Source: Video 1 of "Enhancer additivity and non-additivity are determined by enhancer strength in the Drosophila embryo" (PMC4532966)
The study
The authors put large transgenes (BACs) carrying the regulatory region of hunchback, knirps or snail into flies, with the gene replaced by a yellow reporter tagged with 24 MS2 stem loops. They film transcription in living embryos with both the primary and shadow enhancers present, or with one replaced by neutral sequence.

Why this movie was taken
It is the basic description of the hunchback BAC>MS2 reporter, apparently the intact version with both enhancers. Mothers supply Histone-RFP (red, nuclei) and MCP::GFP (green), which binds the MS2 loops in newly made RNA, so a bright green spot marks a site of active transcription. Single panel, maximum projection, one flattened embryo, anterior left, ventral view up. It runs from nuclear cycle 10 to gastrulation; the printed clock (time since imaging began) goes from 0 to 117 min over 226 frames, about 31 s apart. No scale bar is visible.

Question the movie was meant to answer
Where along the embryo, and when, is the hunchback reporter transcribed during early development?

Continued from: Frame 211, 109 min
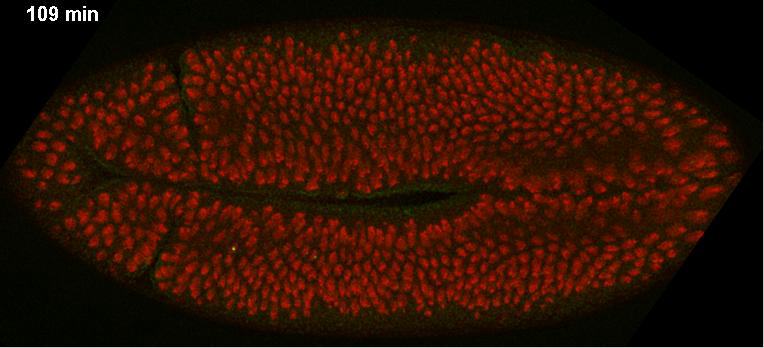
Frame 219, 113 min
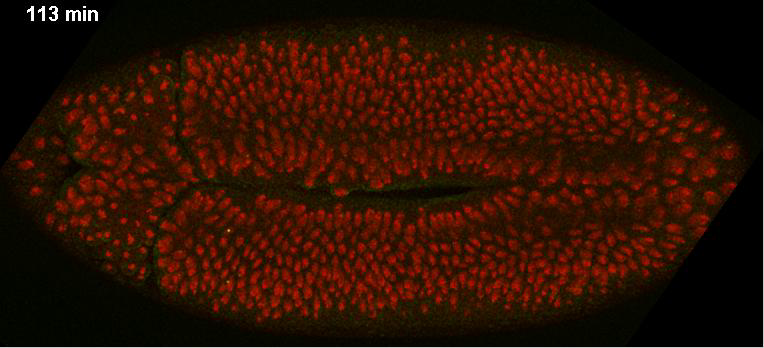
Groups of head cells enter mitosis while the trunk stays in interphase, so division is no longer shared by the whole embryo. From about 110 min, Histone-RFP chromatin condenses in clusters on both sides of the head, just ahead of the cephalic furrow. By 112 min some nuclei are compact plates inside rounded cytoplasmic outlines, and by 113 min many are smaller bodies, some apparently paired, so sisters are probably separating. This fits the known cycle 14 mitotic domains, where local zygotic String (Cdc25) activates Cdk1 in separate cells roughly 65–70 min into the cycle, as here.

Meanwhile, the ventral groove closes through the head, leaving a widening anterior pit, probably the anterior midgut primordium. One cephalic furrow arm curves in to meet the midline. The mid-embryo pit stays open.

Behind the furrow, the persistent hunchback-reporter nucleus vanishes for a single frame near 111 min and is back half a minute later. That is very fast for a loaded gene to empty and refill, so a brief move out of the imaged depth is at least as likely as a gap between bursts. A neighbour's spot fades by 113 min and another appears farther out on the flank.

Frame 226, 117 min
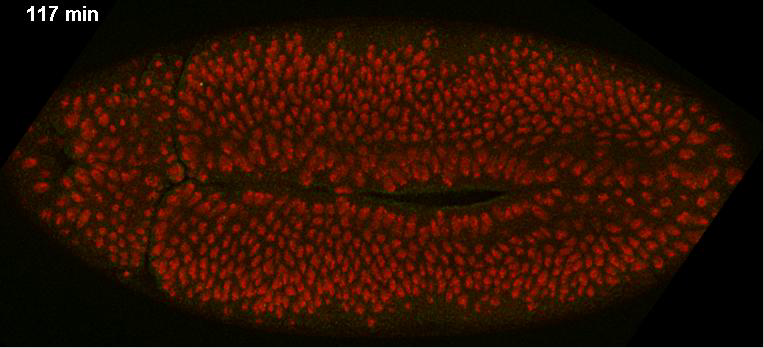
Head cells finish their local divisions as gastrulation continues, and the trunk stays largely in interphase. The compact Histone-RFP bodies of 113 min give way by 117 min to more numerous small, round nuclei on the head flanks, probably daughters re-forming. Rounded cells still border the cephalic furrow, so division within these domains is staggered. Along the posterior seam, nuclei look smaller and more irregular by 116–117 min, perhaps condensing mesectoderm, or simply tilted or deeper.

The second cephalic furrow arm joins the first at the midline, and the anterior pit narrows. The open ventral pit shifts posteriorly: its front end closes while its rear reaches farther back, probably as germband extension carries the tissue along.

The persistent hunchback-reporter nucleus behind the furrow dims by about 116 min, roughly eleven minutes after it began. Another farther out on that flank appears near 114 min and dims, and one on the opposite flank fires and brightens from about 115 to 117 min. Late anterior transcription thus occurs in few nuclei, starts at different times and often lasts minutes. A weak posterior-flank spot disappears after 113 min; the out-of-view stripe remains unresolved.

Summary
The early embryo is a syncytium in which maternal gradients, known from other work to include anterior Bicoid, tell nuclei where to transcribe hunchback, while shared mitotic waves determine when they can. From 0 to 45 min, four mitoses each cleared MCP::GFP spots as Histone-RFP chromatin condensed. Anterior nuclei restarted about three to four minutes after sister separation where this could be timed, and transcription windows lengthened from about four minutes (probable cycle 11) to about ten (cycle 13). In cycle 14 the anterior domain returned at 46–48 min. Without a mitosis, it shrank to a band by about 63 min and to a sparse row of nuclei by about 71 min, which lingered until about 91–93 min. A posterior domain arose from 51 min, gained nuclei until about 77 min, narrowed to a stripe by about 93 min and was carried tipward during gastrulation. Ventral nuclei sank from about 94 min, the furrow opened by 102 min and closed mainly from the posterior, the cephalic furrow met the midline, and head cells divided locally from about 110 min.

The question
The movie answers this clearly for the main pattern and partly for its end. Through cycles 10–13 the reporter is transcribed mainly in the anterior 40% or so of the visible length, reaching almost mid-embryo, only in interphase: spots are present at 0 min and absent after mitosis at 15 min. In early cycle 14 the anterior domain is dense with a sharp posterior limit (by about 50 min), then becomes a band near 40% (63 min), of which a sparse remnant is left at 78 min. The posterior domain appears at 51–58 min and persists as a stripe at 100 min. Its shutdown is unresolved because the tissue moves out of view by about 109 min. Dorsal nuclei are not seen, and one embryo cannot show variability or which enhancer drives each phase, though other work assigns both late bands to a third, stripe enhancer (PMC4368514).

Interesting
1. Late firing behind the cephalic furrow. A few nuclei fire at about 101–117 min, long after the anterior domain faded; two stay on for roughly eight and eleven minutes, with one brief dropout that may be movement in depth. Residual enhancer activity or incomplete repression could explain this. I am fairly sure of the activity, unsure of the cause. Track these nuclei in several embryos, with each enhancer replaced in turn.

2. Posterior-tip silence. The domain begins near the tip, moves slightly forward by about 70 min, and later lies ahead of silent tip nuclei. In gene-circuit models, Huckebein is needed for the forward shift of this domain's rear border (PMC2760955), a plausible cause, but nuclear depth could contribute. Confidence is moderate. Film the reporter in huckebein mutants with deeper imaging.

3. Loss of faulty nuclei. Two close neighbours divided in line on the posterior flank; one stayed bridged, and two touching daughters then apparently failed the next division. One left the surface by about 19 min, leaving a gap, while the other remained over-bright. This suggests that nuclear fallout removes some damaged genomes. The segregation defect is fairly clear; inward sinking is inferred. Image deeper into the yolk, and compare embryos lacking Chk2, which earlier work showed is needed for damage-induced fallout.

4. Reporter RNA at mitosis. At 40–44 min, MCP::GFP haze on and between dividing chromosomes is confined to the former hunchback domain, and the snail reporter movie shows similar haze within its own domain. It is probably released RNA held near the spindle; confidence is moderate. Image an MS2-free embryo, and label yellow RNA in fixed dividing embryos.

